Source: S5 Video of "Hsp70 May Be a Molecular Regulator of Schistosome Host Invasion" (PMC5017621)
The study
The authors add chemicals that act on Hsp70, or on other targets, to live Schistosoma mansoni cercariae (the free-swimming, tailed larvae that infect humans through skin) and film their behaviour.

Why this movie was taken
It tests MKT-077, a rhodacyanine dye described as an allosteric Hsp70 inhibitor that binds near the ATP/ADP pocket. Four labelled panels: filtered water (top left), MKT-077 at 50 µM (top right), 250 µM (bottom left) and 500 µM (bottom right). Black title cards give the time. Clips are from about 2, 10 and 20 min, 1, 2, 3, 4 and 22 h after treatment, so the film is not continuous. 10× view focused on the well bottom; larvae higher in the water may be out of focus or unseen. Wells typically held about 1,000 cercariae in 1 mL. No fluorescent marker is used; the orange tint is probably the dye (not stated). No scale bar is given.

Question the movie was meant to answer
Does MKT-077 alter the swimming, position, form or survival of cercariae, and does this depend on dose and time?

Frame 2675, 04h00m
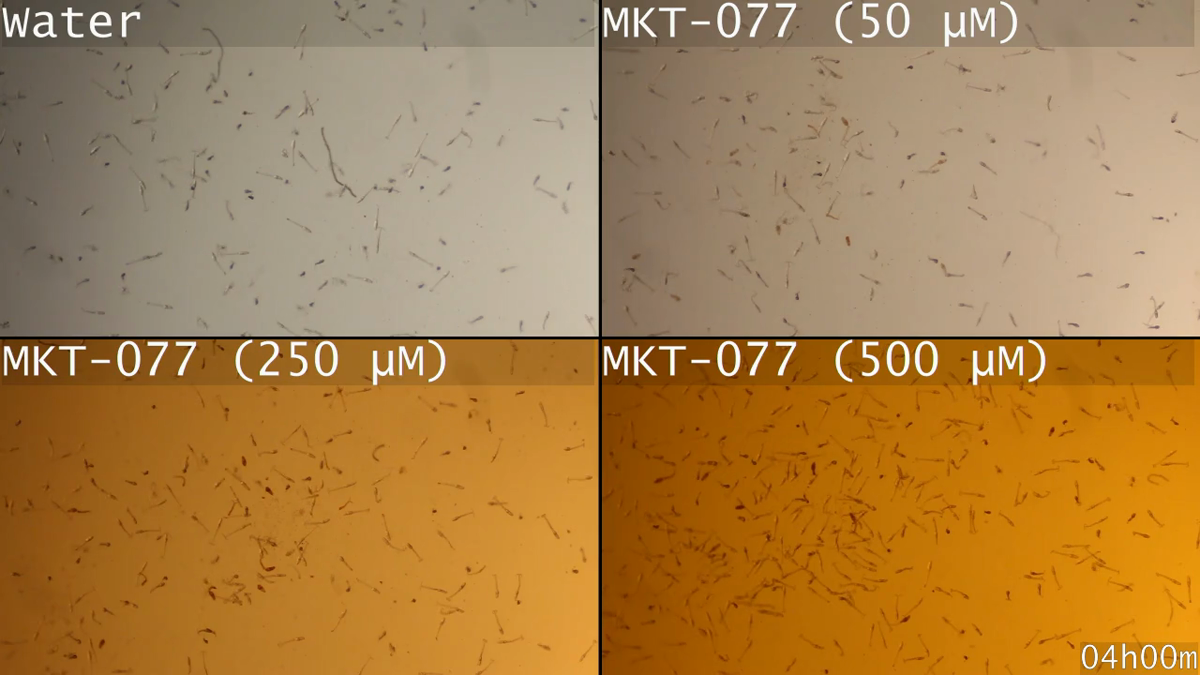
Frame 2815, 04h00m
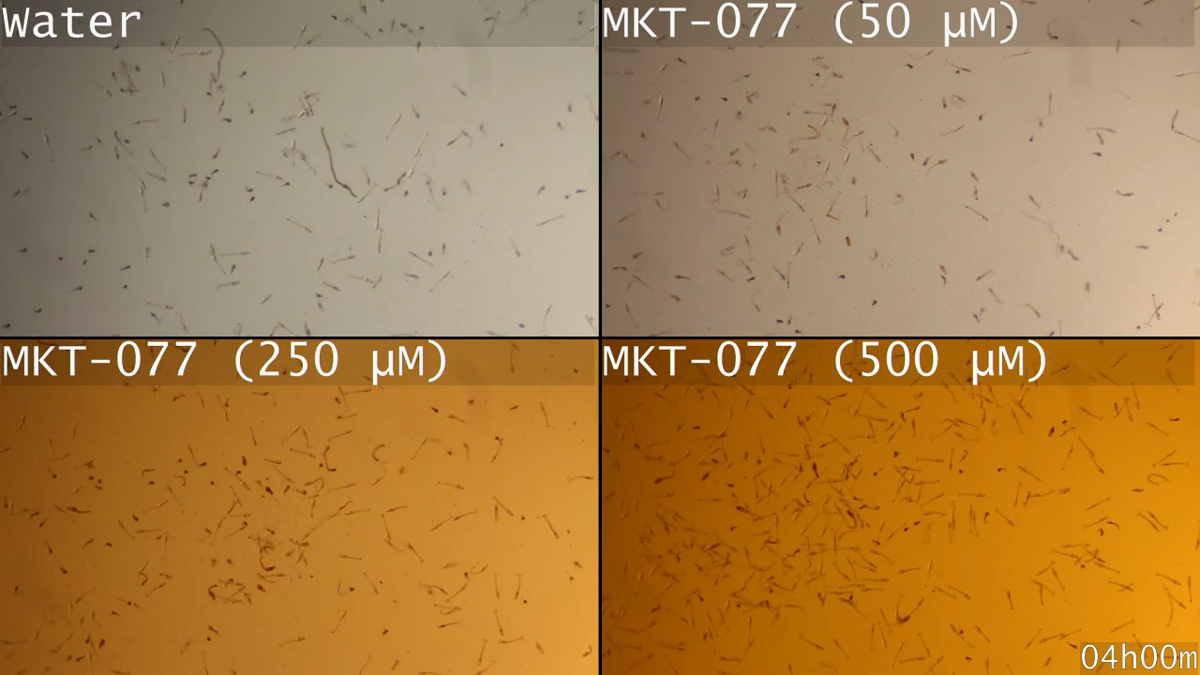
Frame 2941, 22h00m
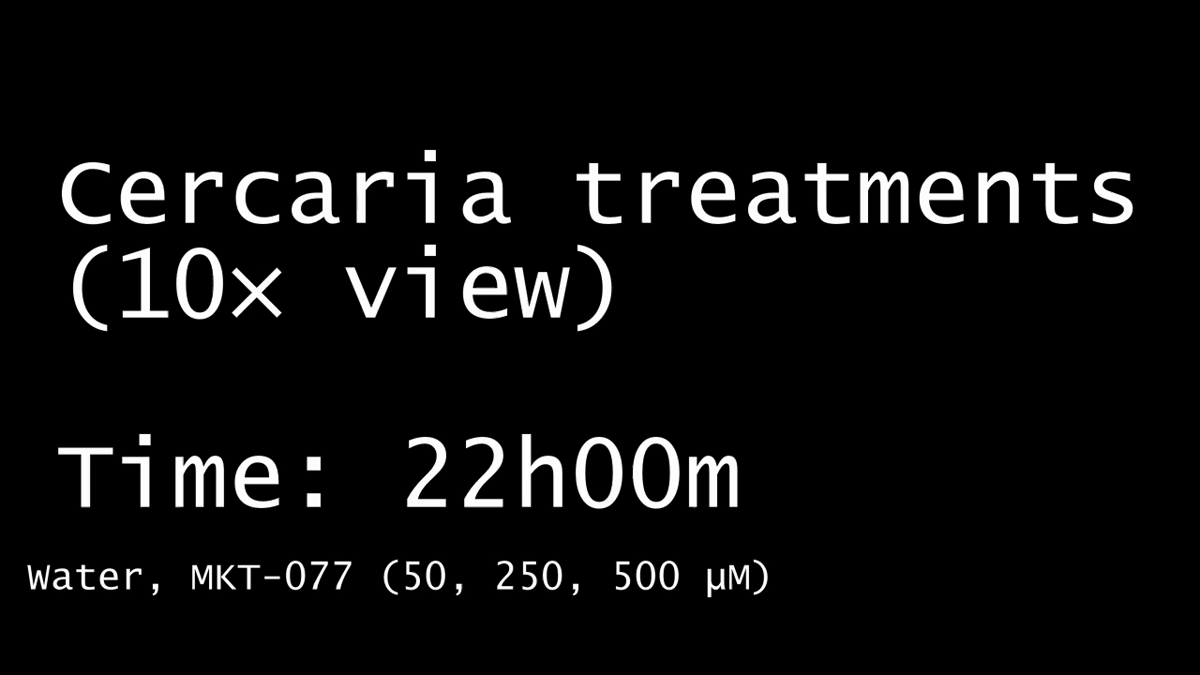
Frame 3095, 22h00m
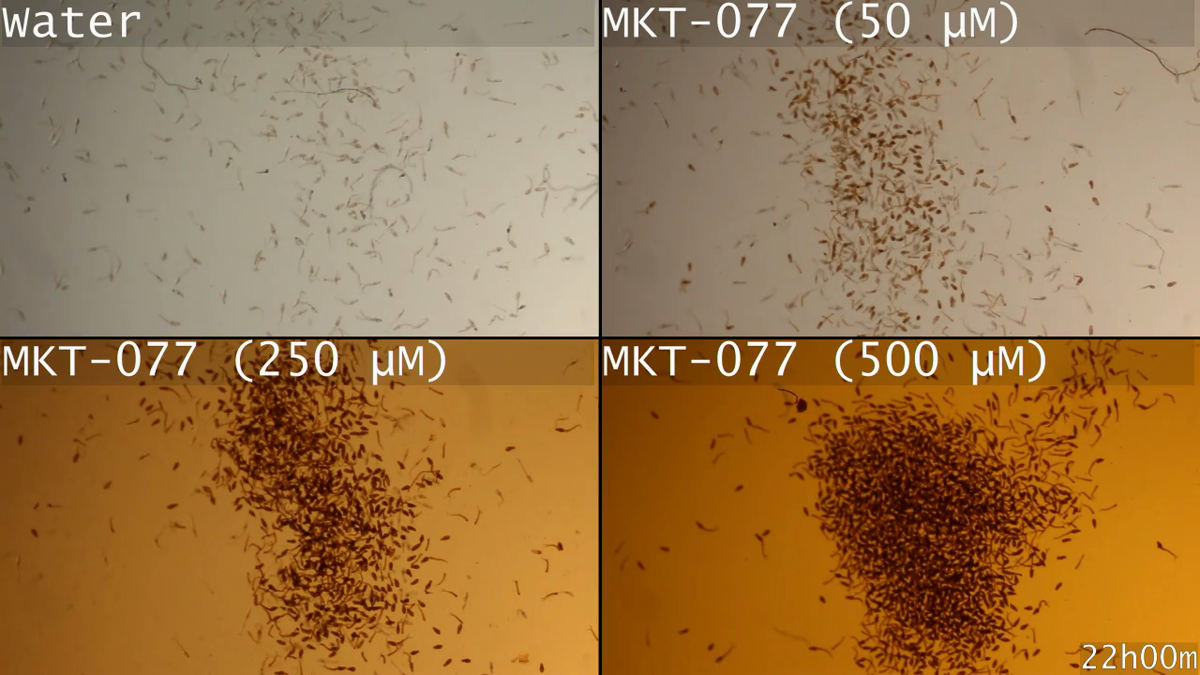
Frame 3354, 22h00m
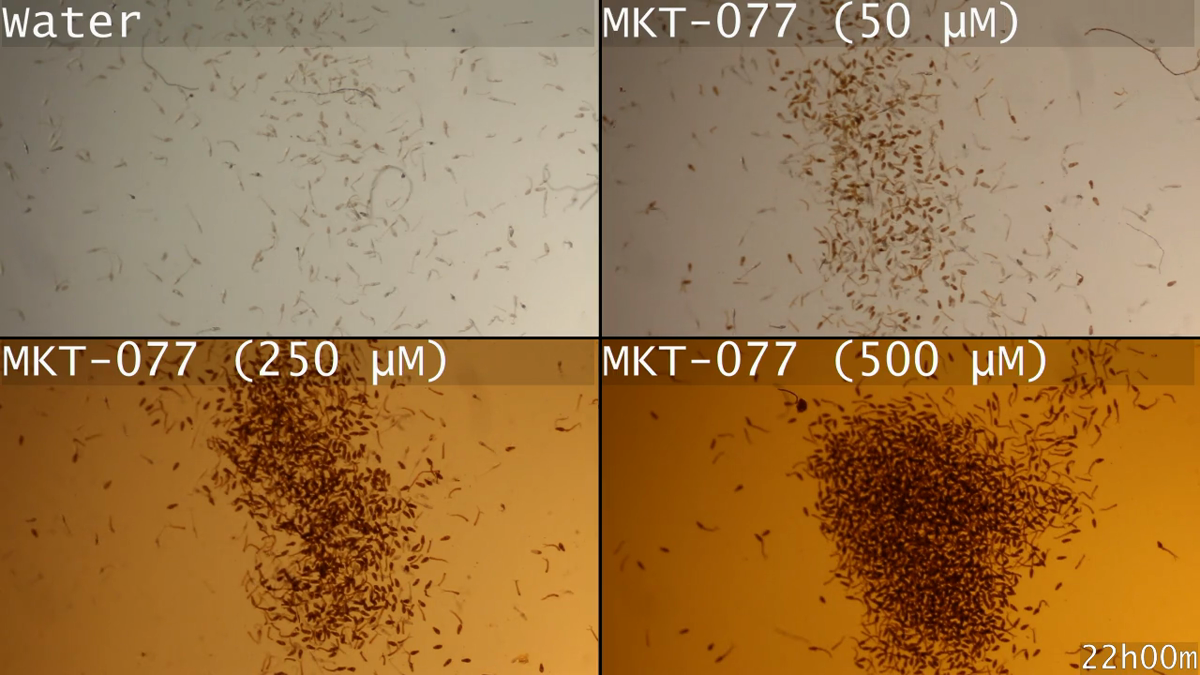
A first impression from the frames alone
All-or-none dye filling of individual larvae sharing one well. At 4 h a few plump, strongly tinted, still bodies lie beside slim, pale, tailed larvae that keep moving. By 22 h the tinted class is large, yet pale movers persist, and clear intermediates are few at this magnification. All larvae share one bath, so graded poisoning should give graded tint. Two classes suggest that each larva crosses a threshold, such as tegument failure, collapse of dye export or runaway mitochondrial loading. The tinted bodies look much darker than the pale bath, so they probably bind or concentrate dye. Dead larvae taking up dye passively would also give two classes.

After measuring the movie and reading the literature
Orange drug stains still larvae, rarely swimming ones
In one well of a coloured drug, many immobile parasite larvae were strongly orange after 22 hours while nearly all swimming neighbours were not, most simply because dead or dying larvae no longer keep the dye out.

No larva is seen turning orange, and no viability stain or heat-killed larva was placed in this dye. Whether filling precedes or follows death is therefore untested. What follows concerns colour and movement in one 50 µM well, with partial support from a second.

Cercariae of Schistosoma mansoni were kept up to 22 h in MKT-077, an orange dye used as an Hsp70 inhibitor. At 22 h, 254 of 447 static peaks were strongly orange against 3 of 152 moving instances; at 4 h, 5 of 147 against 0 of 365; in water none. The 250 µM well at 22 h agrees: 349 of 649 static peaks against 1 of 117 moving instances were dark. Of the three moving exceptions, one is an edge overlap and two come from one spot where an orange tailed larva shifts slightly, either nudged or feebly alive. Without dye, 1 of 3559 peaks in three other movies passed the cut, although many of those larvae were plump or dead-looking. The colour is therefore dye in or on the larva.

Three results go against the first reader's sharper claim. With thickness reduced as a factor, tint is close to continuous: among 197 isolated peaks two components gain only 2.3 BIC, and at 4 h one component fits better. Of the static peaks at 22 h, 136 of 447 are pale, so stillness does not predict tint. And a paste test shows that additional compression can lower a tinted patch below the cut (15 of 96 remain at JPEG quality 30), so moderately tinted swimmers cannot be excluded. Swimmers outside the band nevertheless rarely reach even that lowered level (4 of 106 above 0.73).

The simplest explanation is a dead-stain: the surface barrier of a dying larva fails and the dye enters and binds. Killed cercariae take up propidium iodide and Hoechst while live ones do not, the nearest published result I opened. The source paper reports increased death at 22 h but, in the passages read, not the staining; Fig 3D shows only 500 µM at 2 h. Its text gives 100 µM where the movie says 50.

The more novel reading, that each living larva keeps the drug out until a barrier fails and that this failure comes before death, is not excluded. It would matter because living cancer cells load MKT-077 40-50 fold, so poor entry could explain the absent behavioural effect. Colour is not a dose measurement, however, and no test here separates the two.

Verdict: a real association, most likely ordinary staining of dead larvae, new only in its dye.

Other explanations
1) Threshold in a still living larva (loss of dye export, runaway mitochondrial loading) that precedes death: about 15%. For: MKT-077 is concentrated 40-50 fold by living cancer cells; one tinted tailed larva possibly moves. Against: 3 of 152 and 0 of 365 moving instances strongly tinted; intermediates common rather than few. A short loaded-and-moving phase would be missed.
2) Dye deposited on the surface of still larvae: about 5%. Tint follows body outline; inside versus surface cannot be told at this resolution.
3) Thickness or crowding alone: about 2%. Thickness exaggerates the two-class look, but plump dye-free larvae do not reach the tint and isolated larvae do.
4) Compression hiding tint in swimmers: about 3% as the whole cause. Extra compression can pull tinted patches to 0.73, yet the median swimmer is 0.51 and outside the band only 4 of 106 exceed 0.73; blur of 3-6 pixels did not lower the ratio.

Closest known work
Nearest: PMC7138324 (opened by passage): PI and Hoechst stain 100% of killed S. mansoni cercariae, tails included, and do not visibly stain live ones. Same species, stage and live/dead contrast; differs in dye and in using known dead larvae. Left as new: only that the drug MKT-077 itself gives a similar still/moving contrast in treated cercariae.
PMC2910722 (opened by passage): PI/FDA separates dead and live schistosomula. Later stage, other dyes.
PMC3355126 (opened by passage): living cancer cells accumulate MKT-077 40-50 fold, most within about an hour. Same drug, live cells not larvae.
PMC3338522 (opened by passage): MKT-077 localises to mitochondria of MCF7 cells; no larvae.
PMC6524036 (abstract in search only): trypan blue and neutral red on live and dead S. haematobium eggs.
Gold 1997 on vital dyes in schistosomula: seen as a citation in a check, not opened. Searches for MKT-077 with schistosomes showed no report of worm or larva staining by it.

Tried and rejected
First script gave no output, replaced by a check. Connected-object segmentation lost crowded larvae; darkness peaks were used instead. Blue-minus-red bimodality was rejected as partly thickness. My earlier inspection in a check covered detections chosen by blue-minus-red, not the three above the ratio cut; these were then inspected and one spot remains ambiguous. Blue is nearly extinguished in the 250 and 500 µM baths, so green-minus-red was used; in these wells some untinted-looking silhouettes also score up to 0.6, so they support the 22 h contrast only. Dark bodies without dye and a local dye pool were rejected. Efflux search found nothing on schistosome larvae.

